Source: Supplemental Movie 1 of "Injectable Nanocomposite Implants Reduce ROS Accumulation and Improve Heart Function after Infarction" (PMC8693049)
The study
The authors encapsulate heart cells isolated from the ventricles of newborn rats in small droplets of a hydrogel made from decellularized omentum, either plain (pristine) or mixed with gold nanoparticles (composite), and test how these cardiac implants behave in culture and as a treatment for injured mouse hearts.

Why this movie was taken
It belongs to a set of three movies of the excitation threshold test. Implants in medium at 37 °C sit between two carbon electrodes 1 cm apart and receive 50 ms square pulses at 1 or 2 Hz, with the amplitude raised in 1 V steps. Imaging is on an inverted fluorescence microscope, acquired at 100 frames per second; playback speed is not stated. A single green channel is shown; the text supplied does not say what the green reports. The printed word 'Off' probably refers to the stimulation. Which hydrogel, culture age and voltage are shown is not stated. Scale bar 100 µm.

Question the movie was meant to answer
Does the implant move, and does any movement change with the state of the electrical stimulation?

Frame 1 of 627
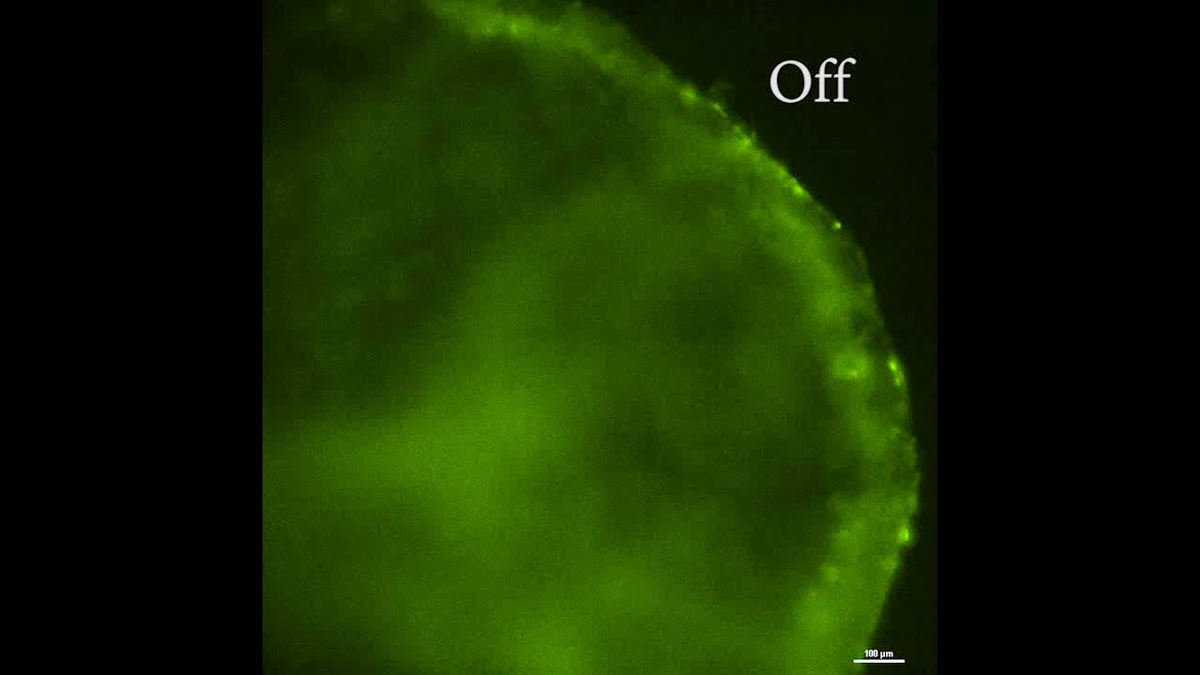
This implant is a droplet of omentum-derived matrix, over a millimetre across, populated by neonatal rat ventricular cells: cardiomyocytes, probably with the fibroblasts and endothelial cells that usually accompany such isolations. In heart muscle generally, depolarization opens L-type calcium channels, the entering calcium releases more from the sarcoplasmic reticulum, and calcium binding to troponin lets myosin pull on actin. Gap junctions pass the excitation from cell to cell, so a well-coupled population shortens together and can deform the soft gel around it. Neonatal myocytes may also fire spontaneously.

The experiment probes whether field pulses can bring enough membrane to threshold to capture the tissue. A lower threshold would suggest more excitable or better-connected cells; pulse-locked movement would separate capture from spontaneous beating.

The "Off" label probably means no pulses are being delivered. The droplet holds a smooth, rounded margin, with bright cell-sized spots and a denser rim along it, suggesting that cells gather near the surface, where oxygen and nutrients arrive most easily. The diffuse interior signal is mostly out of focus, so it cannot establish cell density there. The signal could be a calcium dye, another cell label or autofluorescence. One frame cannot show whether the tissue is quiescent or between spontaneous beats.

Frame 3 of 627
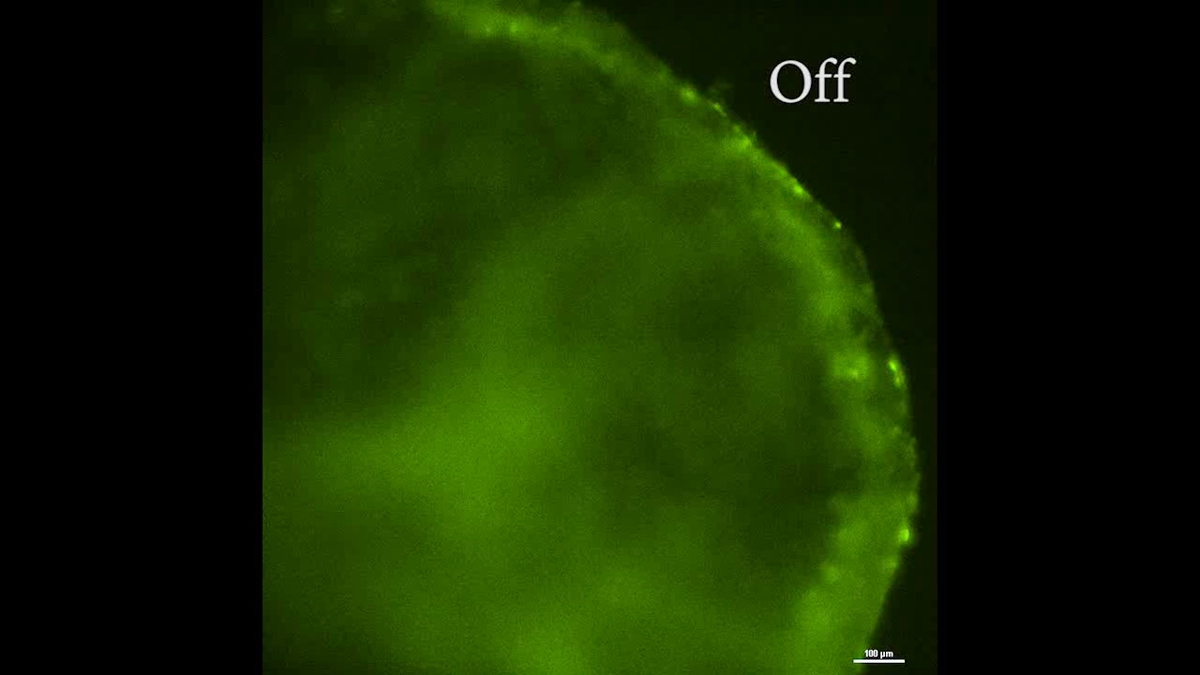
The implant shows no new movement over this interval: the bright cells on its surface and the larger cluster just beneath the rim keep their positions relative to one another, and the margin holds its curve. The cells' signal does not rise; the brighter groups ease by about 2%, too little to read as a calcium event on its own.

This says little about excitability yet. Only about 80 ms separates the two frames, whereas neonatal rat cardiomyocytes generally take a few hundred milliseconds to shorten and relax. The tissue could be at rest, between spontaneous beats, or part-way through a beat and barely past its peak. Telling these apart needs a stretch longer than one beat, in which any shortening would have to be released.

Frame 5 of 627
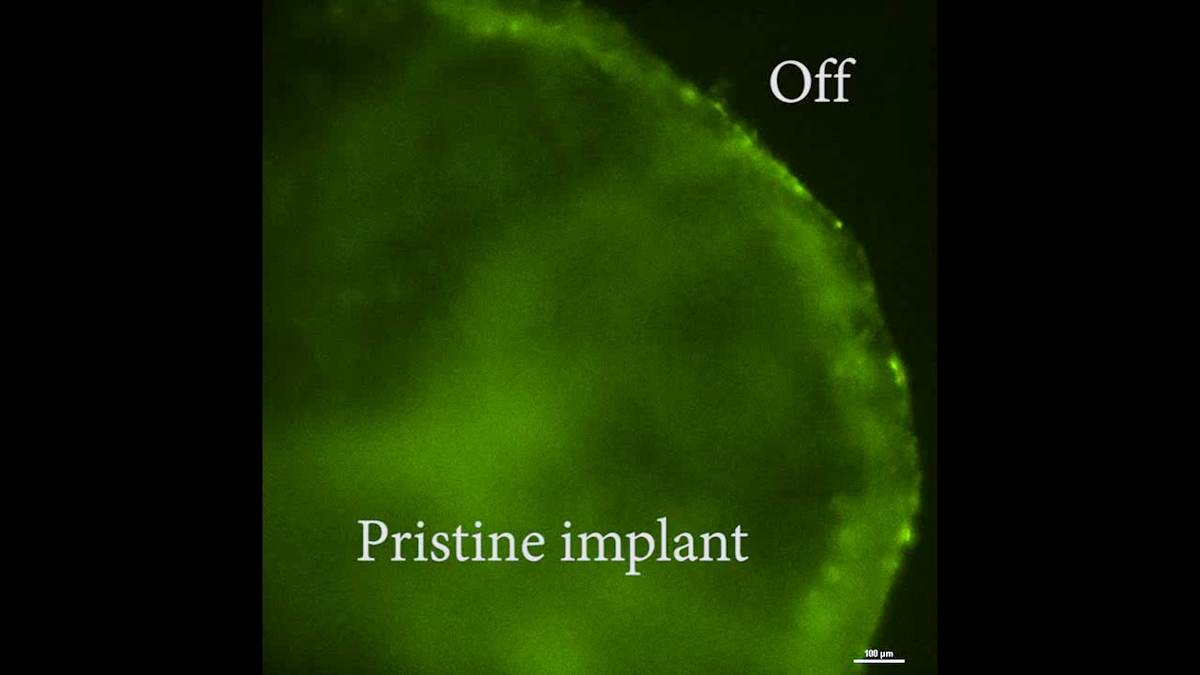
The implant's excitable groups all dim together and its margin moves outward by about 3 µm, so the opening frames caught the tissue in a contracted state and it is now relaxed. The cluster beneath the rim loses almost a quarter of its signal and the band of cells beside it roughly a tenth, while the diffuse interior holds steady. Falling calcium with release of myosin's pull would look like this. The fall takes no more than about 80 ms, faster than calcium is usually cleared in these cells, and comes as a caption appears, so a join between two moments is likelier than one beat followed to its end.

The new label settles which matrix this is: plain omentum gel without gold nanoparticles, the baseline for the composite. Here excitation would have to spread mainly through gap junctions wherever myocytes touch. The wet gel conducts ions and lets an external field reach the cells, but its collagen-rich fibres conduct electrons poorly and could separate cells that have not yet made contact. The authors presumably added gold to help bridge such gaps, which this movie alone cannot test.

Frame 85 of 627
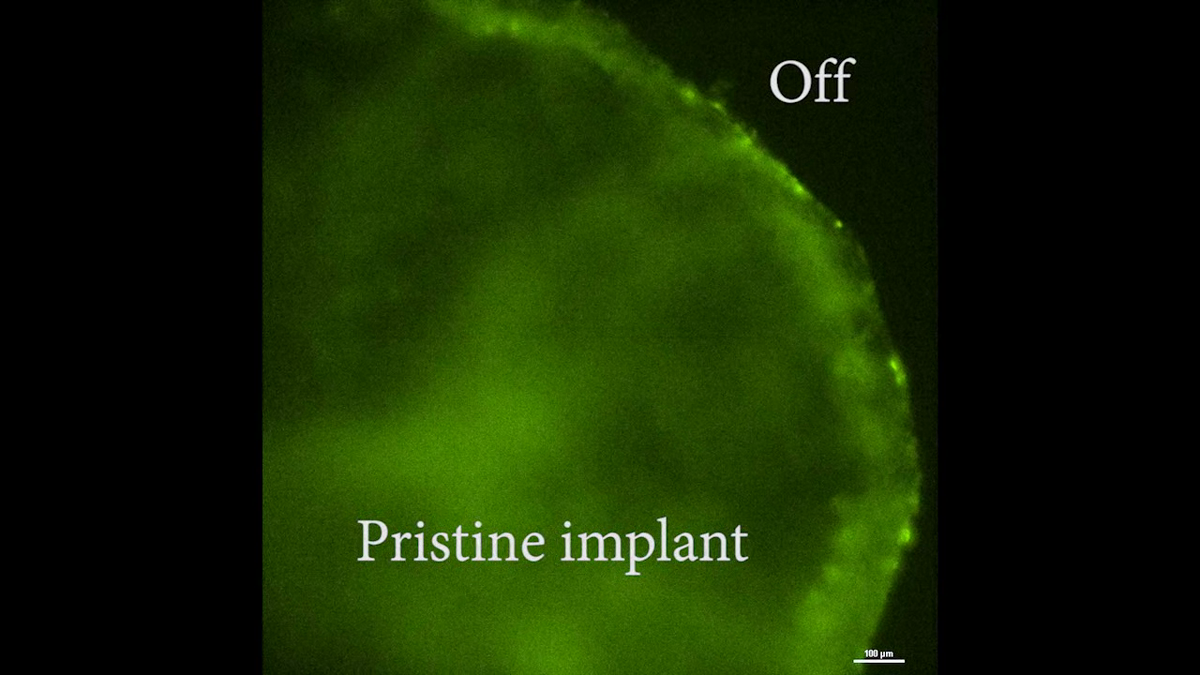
The unstimulated implant stays mechanically quiet: the cells along the rim keep their spacing, the margin neither pulls in nor springs back, and no wave of signal crosses the tissue. The bright groups vary by well under 1% together, and the margin holds to a few tenths of a micrometre.

This stretch says more than the earlier ones. It covers about 3.2 s, ample for a neonatal rat myocyte twitch of a few hundred milliseconds to develop and relax. A tissue beating regularly faster than about 0.3 Hz should have shown at least one contraction, so fast, coordinated spontaneous beating looks unlikely. Slower beating, or twitches by scattered cells too weak to deform the gel, remain possible.

Most myocytes are probably resting with their membranes polarized, held by inward-rectifier potassium current, with no pacemaking group strong enough to drive its neighbours. That gives a quiet baseline against which pulse-evoked movement could be recognised.

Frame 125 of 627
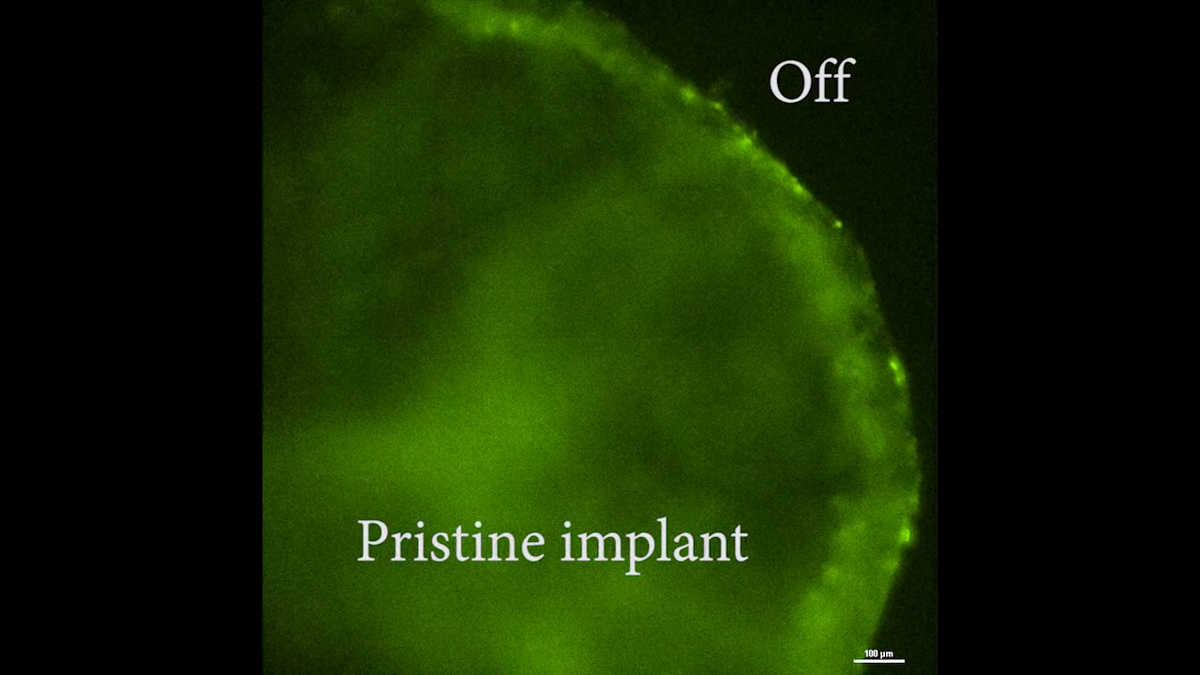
The implant rests without a beat until the very end of this interval, when one stretch of the rim band beside the cluster suddenly brightens by about a tenth while the label still reads "Off". The rise is many times the earlier flicker, yet the margin has hardly moved. If the signal is a calcium indicator, this is the start of a transient: in heart cells generally, calcium enters and is released from the sarcoplasmic reticulum before the filaments visibly shorten.

Two causes fit. A pacemaking group may have fired spontaneously, or a first pulse may have arrived slightly before the caption changes. The almost 5 s of quiet before it makes regular tissue-wide beating faster than about 0.2 Hz unlikely.

The quiet also fits well-coupled, non-beating cells holding any pacemaker silent by drawing away its depolarizing current. Whether this rise spreads and is followed by shortening will show how well the cells are joined.

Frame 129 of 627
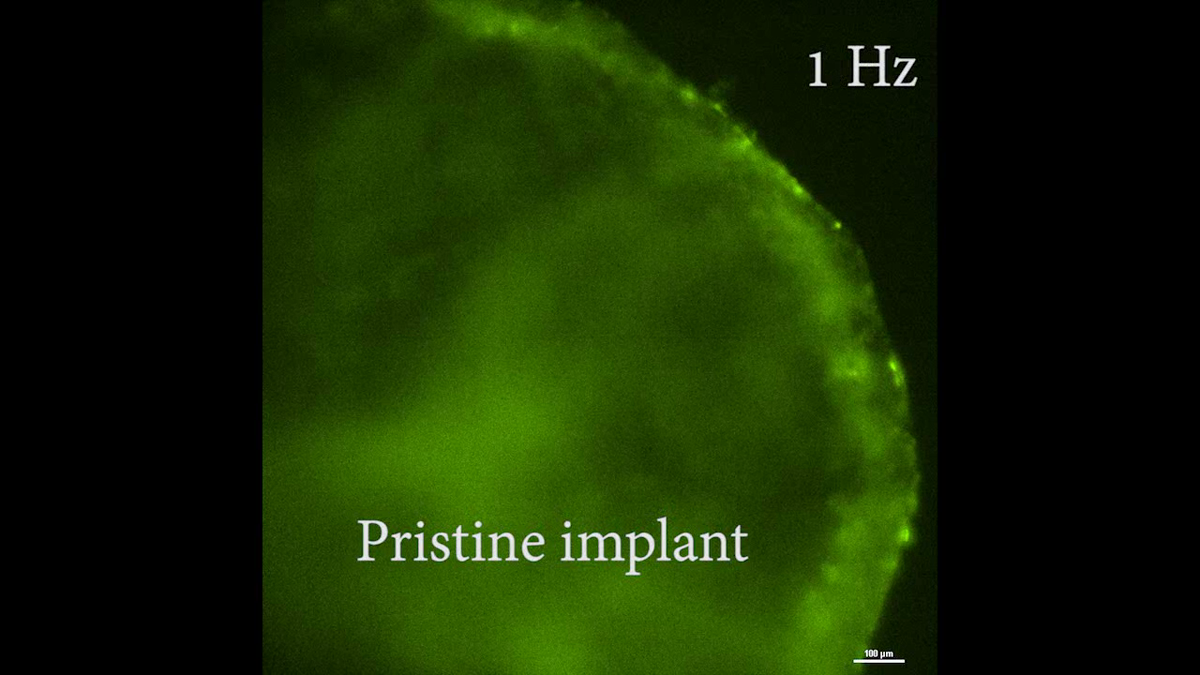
The implant contracts as the label changes to "1 Hz". The brightening that began in one stretch of the rim band reaches the cluster, the farther rim and a few groups deep inside; together they climb about 20% above rest, the cluster about 30%. The margin follows, pulling in by about 2 µm within roughly 160 ms. Signal first and shortening second is the order expected of excitation-contraction coupling: the membrane fires, calcium rises, and myosin pulls the soft gel inward. This makes a calcium indicator the likeliest meaning of the signal.

In field stimulation generally, each pulse depolarizes the cathode-facing side of a myocyte and hyperpolarizes the other. If the depolarized side reaches threshold, sodium channels open and the cell fires. The signal started rising about a tenth of a second before the label changed, so the caption probably lags the pulse slightly. One beat at the switch could still be a coincidence; repeated beats about once per second would be the evidence for capture.

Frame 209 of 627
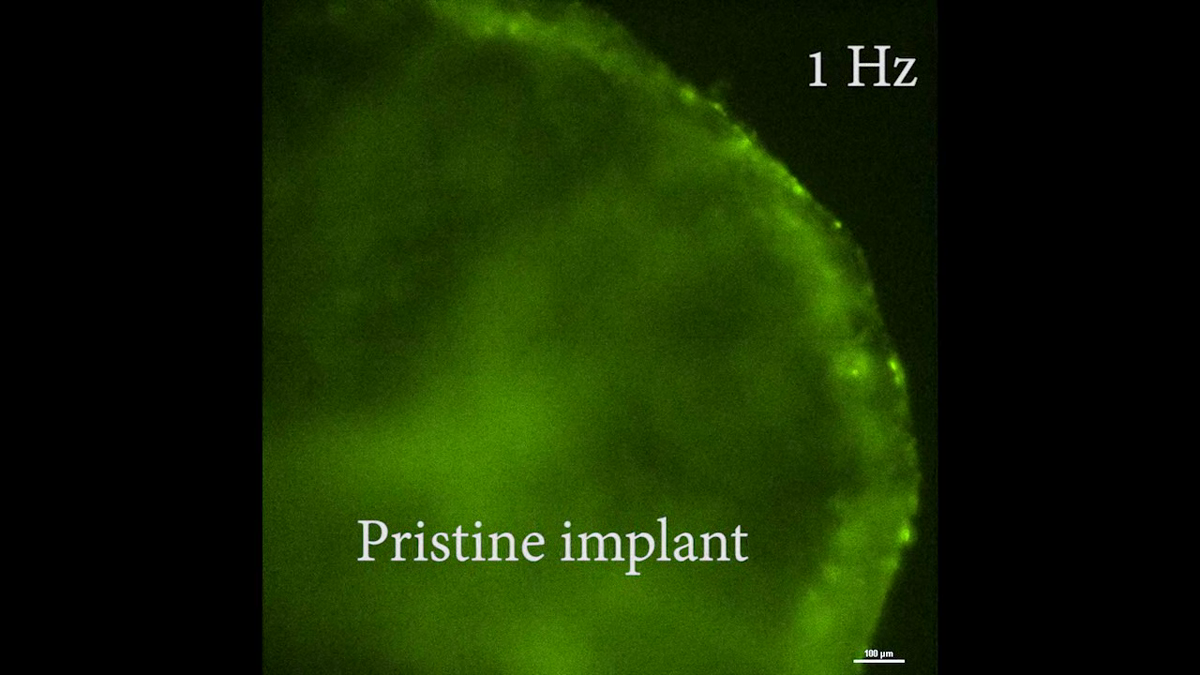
The implant now beats in step with the pacing. The first transient decays and three more follow, about 25 movie frames apart, and the margin pulls in and recoils by about 2 µm with each. Beats this regular, after 5 s of silence, show that the field captures the tissue one to one. Taking the labelled rate as true, one movie frame lasts about 40 ms and the movie plays in real time.

The signal peaks before the shortening by roughly a tenth of a second and falls halfway in about 0.3 s, as calcium is pumped back into the sarcoplasmic reticulum and exchanged for sodium at the membrane. The rise cannot be mere crowding of cells by the contraction, because groups hundreds of micrometres inside the margin brighten too.

The order repeats with every beat: the band beside the cluster leads, and the rim about half a millimetre away follows some 60 ms later. Excitation may spread slowly along poorly coupled cells, or each group may respond with its own delay.

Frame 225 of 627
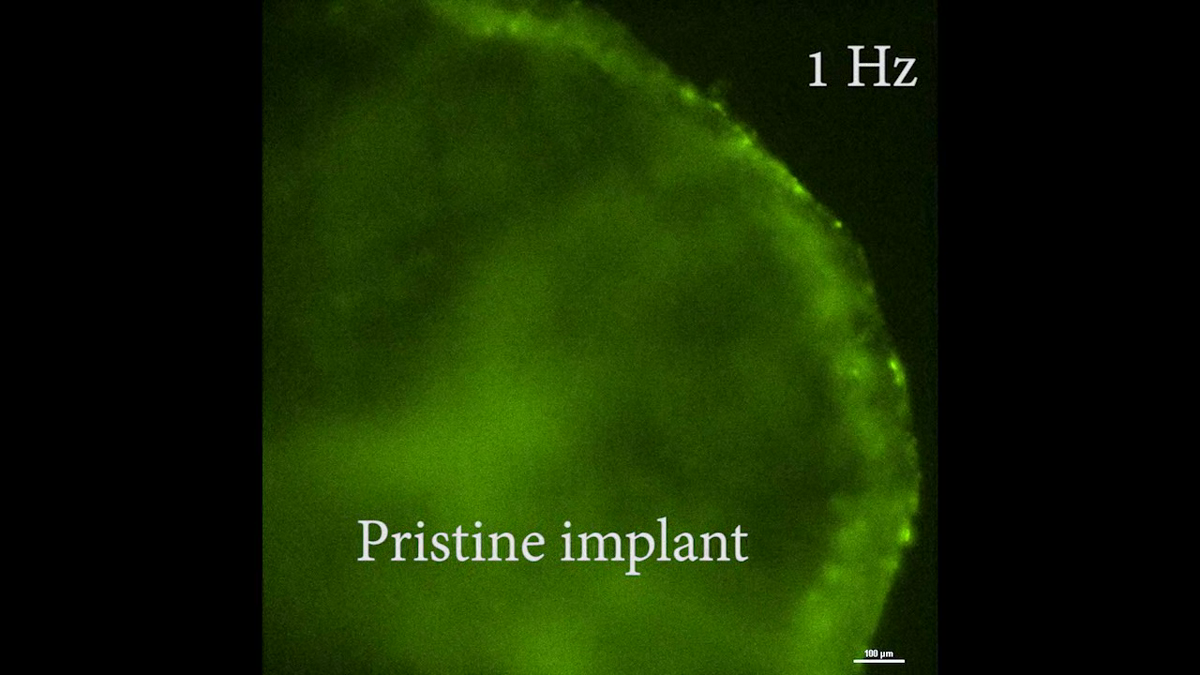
The fourth beat relaxes and a fifth begins at the end of this interval. As calcium is cleared, the bright groups fade and the margin recoils outward by about 1 µm; the signal nevertheless stays some 4-5% above its original resting level just before the next rise, so clearance is not quite finished in the second between pulses.

At frame 225 the same stretch of rim band beside the cluster brightens first again, by more than a tenth, while the cluster and the far rim have barely changed and the margin has only started to move. A fixed starting site on each pulse suggests that these cells reach threshold most easily, perhaps because they are larger, better joined or better aligned with the field. It also fits excitation leaving them for their neighbours. The dimming of the cluster is therefore real decay of its transient, not a loss of image quality.

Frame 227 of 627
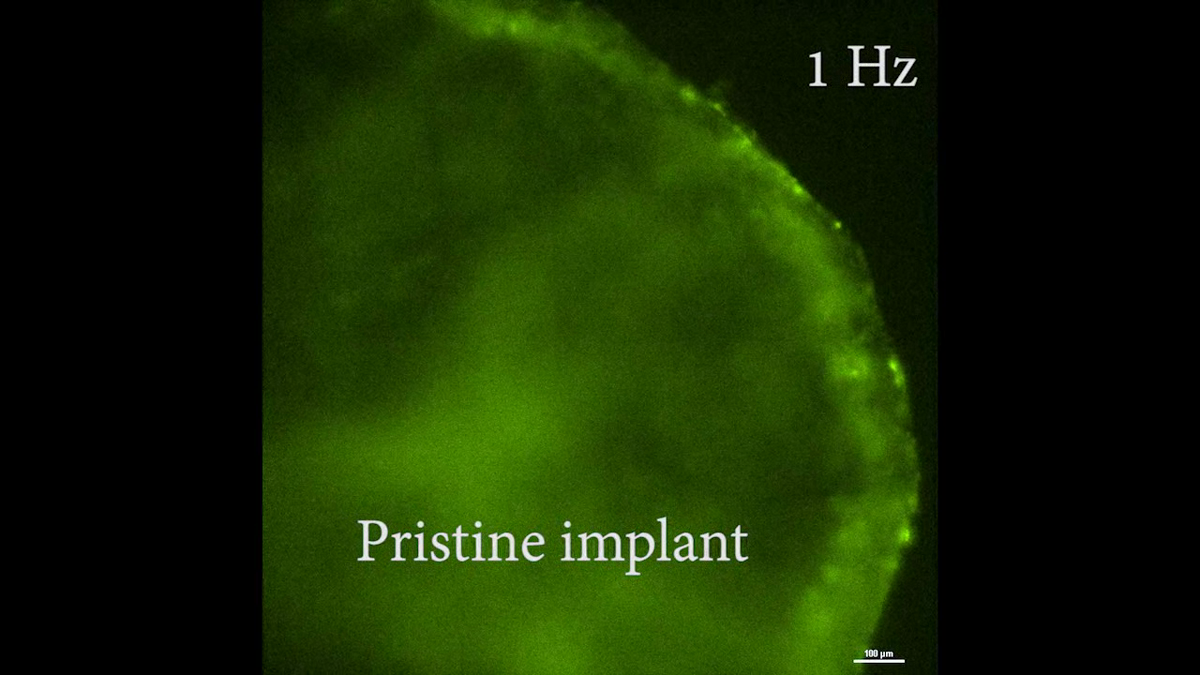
Excitation spreads through the implant in this single short step. The cluster beneath the rim brightens by nearly a fifth, and the far rim and groups deeper inside rise by a tenth or more, while the band that led the beat is already near its peak. The margin pulls in by about 1 µm over the same 80 ms, so the first shortening is under way. The cluster looks brighter and crisper because its calcium signal is rising, just as it did on the earlier pulses.

The delay between the leading band and the rest is a matter of tens of milliseconds. In well-coupled heart muscle excitation would cross half a millimetre much faster, so the delay probably reflects sparse gap-junction contacts in this plain gel, or slower calcium release in the later groups. Either way most of the responding cells join the same beat.

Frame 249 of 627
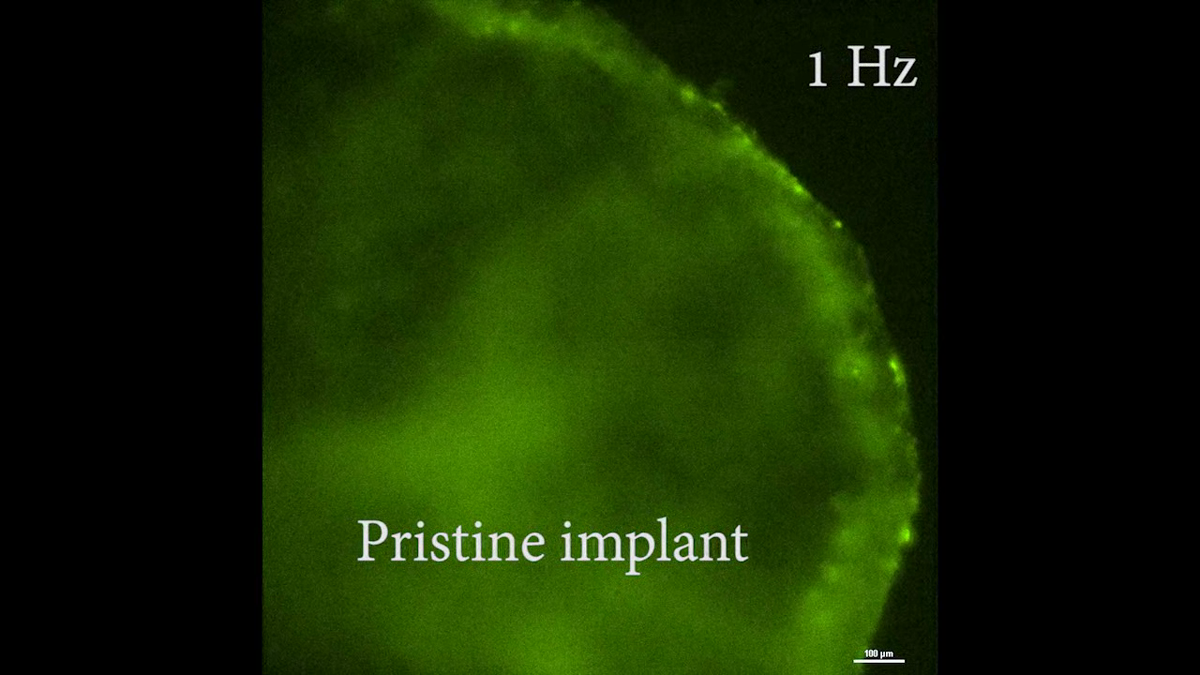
The implant completes its fifth paced beat. The margin reaches its innermost point about 0.15 s into this interval, a little over 2 µm inside where the beat began, and then recoils as the bright groups fade over the next half second or so. The cluster peaks and dims with the others and does not flicker alone.

Five regular beats in about 5 s mean that every 1 Hz pulse has captured the visible tissue. Pulse duration is unlikely to limit it: heart muscle generally needs only a few milliseconds to charge its membrane, and these pulses last 50 ms. The field at this voltage therefore opens enough sodium channels to fire the tissue. How far above threshold it lies cannot be judged without the voltage.

The small, complete twitches also show that the plain gel lets enough myocytes act together to deform it.

